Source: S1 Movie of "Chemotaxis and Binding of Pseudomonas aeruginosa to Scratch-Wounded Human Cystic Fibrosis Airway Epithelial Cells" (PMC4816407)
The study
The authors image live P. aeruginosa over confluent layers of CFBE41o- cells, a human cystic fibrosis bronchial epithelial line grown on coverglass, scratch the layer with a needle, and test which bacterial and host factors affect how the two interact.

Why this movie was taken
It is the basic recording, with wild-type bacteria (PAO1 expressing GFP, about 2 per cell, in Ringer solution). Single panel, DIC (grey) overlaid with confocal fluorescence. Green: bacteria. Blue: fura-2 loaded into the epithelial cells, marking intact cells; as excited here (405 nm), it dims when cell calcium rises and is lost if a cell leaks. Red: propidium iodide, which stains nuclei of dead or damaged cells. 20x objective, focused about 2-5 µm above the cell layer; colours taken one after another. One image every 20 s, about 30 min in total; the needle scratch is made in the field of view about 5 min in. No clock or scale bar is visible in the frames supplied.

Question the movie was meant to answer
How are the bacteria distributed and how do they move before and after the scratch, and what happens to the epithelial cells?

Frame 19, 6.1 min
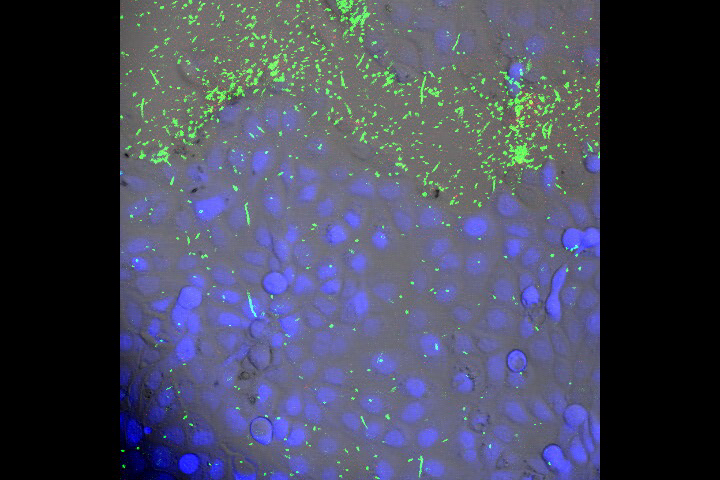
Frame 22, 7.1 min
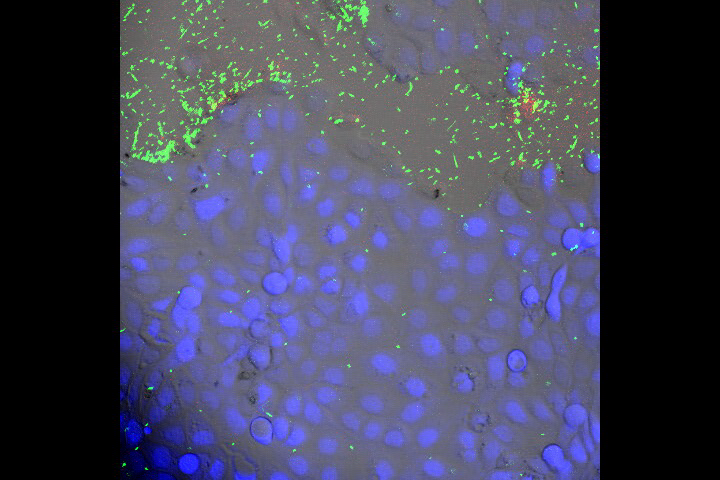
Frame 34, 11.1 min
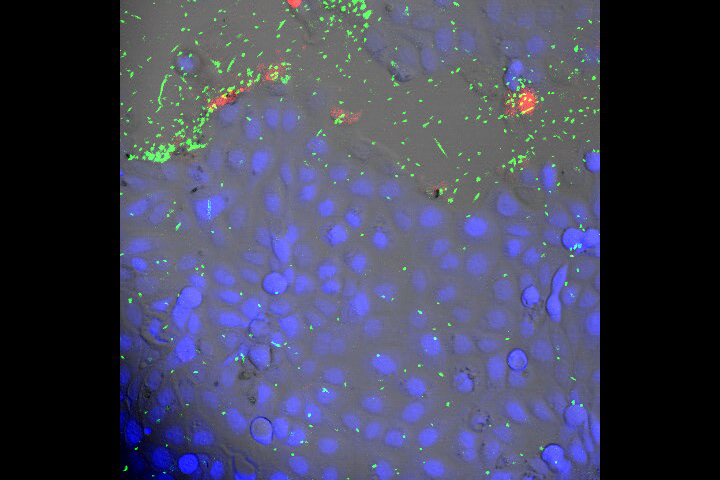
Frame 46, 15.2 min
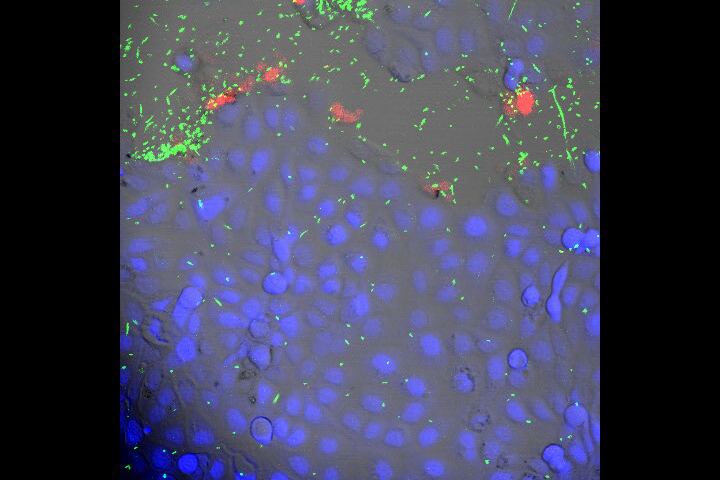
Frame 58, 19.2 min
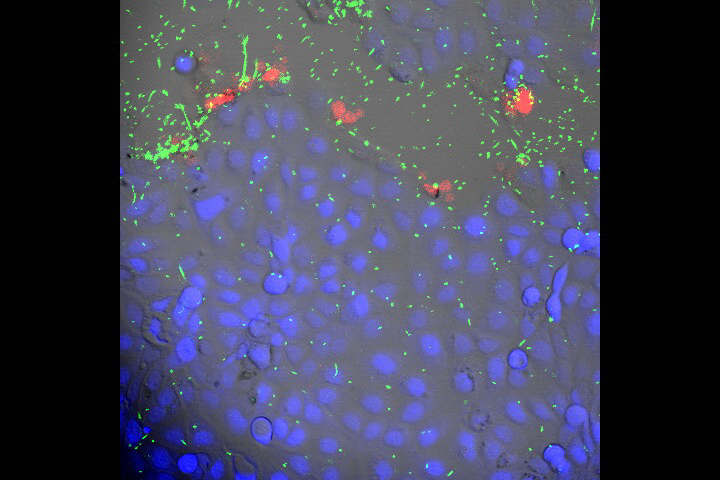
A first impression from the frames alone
The longest-held crowds sit on material with little fura-2 and, at first, little propidium iodide. Seen: at 5.7-6.1 min bacteria line the whole left edge. From 6.7 min they concentrate at its lower end, while the apex that stains strongly with propidium iodide holds fewer. The upper-edge cluster also persists on an area with little of either dye. Inference: exposed matrix, basolateral membrane or a dye-empty cell remnant may hold bacteria better than dead nuclei do, so attraction and retention may have different targets. Companion movies show that bacteria lacking pili still gather, but that does not settle what retains them here.

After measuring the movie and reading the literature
Bacterial crowds linger at slow-dying wound cells
After a scratch, the longest-lasting crowd of Pseudomonas sits on torn cells that take up the death dye only slowly; two slow-dying cells in a second movie drew late crowds that thinned as they stained, but in this movie the crowd did not leave faster than the rest of the wound emptied, so the cause stays open.

After the scratch, P. aeruginosa lines the whole torn left edge. The reader saw the crowd then remain at the lower end, where dyes are weak, and thin at the propidium iodide-stained apex. The contrast is real: from the swarm to the end, bacterial area goes from 24 to 28% at the lower end and from 22 to 5% at the apex, at every threshold tried and without drift.

The generalisation fails. Of three dye-poor crowds one kept its density; the upper-edge cluster lost over 60% and the lower-right patch went from 38 to 6%. Dye-poor tiles outside the lower edge retain the least. Nor does the lower edge stay PI-free: PI area grows about tenfold, and late bacteria barely avoid its PI-positive pixels. 'Held' is uncertain: some pixels are almost constantly occupied, yet the crowd rearranges between frames, and 20 s sampling cannot separate stuck bacteria from milling ones.

S3, the only other movie with both dyes and responding bacteria, suggests an alternative. One torn central cell loses fura-2 at the scratch, stays almost PI-free for about 13 minutes, gathers a crowd along its rim, and loses it as its nuclei turn red. A second late cell does likewise. Two lower-edge spots in S1, sharing one crowd, also peak before PI half-rise. That is 4 of 7 late-staining sites; the other three peaked with the general swarm, and PI timing predicts nothing significantly across sites.

The decisive check splits the movies. After PI half-rise both testable S3 crowds fell faster than the surrounding field, but only 3 of 8 S1 sites did, and neither lower-edge spot; the lower-edge core declined less than the field. So the delayed build-up is shared, but departure on death is seen only in S3. At the lower edge immobilisation on torn cells remains a strong rival, supported by the pilus mutant's weak late holding (Figs 7 and 8) and by PI-positive S3 cells that keep a third of their peak.

The build-up fits the authors' conclusion that bacteria seek dying rather than dead cells, and the chemotaxis mutant forms no crowds, though its label is dim. Leak, matrix and membrane were not imaged, so both the leak account and the reader's substrate idea are inference. Others report dead-cell tropism and flagellar binding to basolateral heparan sulfate.

The authors say they could not resolve selective immobilisation. What remains is a narrow question: does crowding precede PI entry at slow-dying cells? It needs faster imaging, a leak marker, and pilus-less and non-chemotactic strains with PI.

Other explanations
1. Immobilisation on any torn cell, set by how much folded material there is: 25%. For: the lower-edge crowd outlasts the field while staining; S3 cells A and the right PI cell (highest autocorrelation) hold bacteria while PI-positive; pilus-less PAK falls to about 1.5-fold at 15 min against 5-fold in wild type (Fig 7G; Fig 8). Against: rearranging crowd.
2. Selective holding by exposed matrix, basolateral membrane or a ghost (the reader's): 20%. For: near-constant pixels at the lower edge; the upper-edge cluster, PI-free throughout, leaves fixed spots in median images. Against: the right-lower dye-poor patch empties to 0.16, dye-poor tiles elsewhere retain least, bare floor holds about 2%. No matrix or membrane label: untested rather than excluded.
3. Focus or geometry: material raised into the 2-5 µm plane shows more bacteria: 10%. Single plane, folded margin. Against: the apex is folded too and was equally crowded at frames 18-20.
4. Overlay artefact (red hiding green): excluded as main cause; overlap is rendered yellow and counted.

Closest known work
PMC4816407 (source, opened): nearest. Same data; swarming to dying cells, later immobilisation, pili for binding; does not resolve sites. Left as new: the per-cell order of crowding and PI at 3 crowds in 2 movies.
PMC5158079 (passages read): P. aeruginosa binds apoptotic and necrotic cells ('dead cell tropism'), cites the source, and offers dead cells as an alternative to basolateral exposure. Same: retention on dying material. Differs: adhesion assays in MDCK, no time order against PI at a live wound.
PMC3320588 (passages read): flagella bind basolateral heparan sulfate proteoglycans, pili bind apical N-glycans; its references include Roger 1999 on fibronectin/α5β1 integrin in repairing airway epithelium. Makes rival 2 plausible, untested here.
PMC10062669 (abstract only): review of basolateral access.
Searches 28-30, 35, 36, 39 gave no paper on per-cell crowd timing against PI.

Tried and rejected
Dye-poor substrate as a general predictor of holding: rejected (1 of 3 dye-poor crowds holds; tiles). PI half-rise as a general predictor of crowd timing or retention: not significant in any of 6 tests. Crowd leaving faster than the field after PI rise: 2 of 2 in S3, 3 of 8 in S1, 0 of 2 at the lower edge; 5 of 7 S3 sites stained too early to test. 'Bacterial peak before PI half-rise' across all sites: 12 of 15, but mostly trivial because the first swarm precedes staining. Pixel autocorrelation to separate stuck from swimming cells: small, ambiguous at 20 s. Threshold and drift artefacts: excluded. S12, S14, S4 as substrate tests: no dyes. In S8, Syto 11 bacteria are dim and damaged cells turn greenish, so its negative has limited sensitivity. A check returned nothing and was rerun as 22-23.

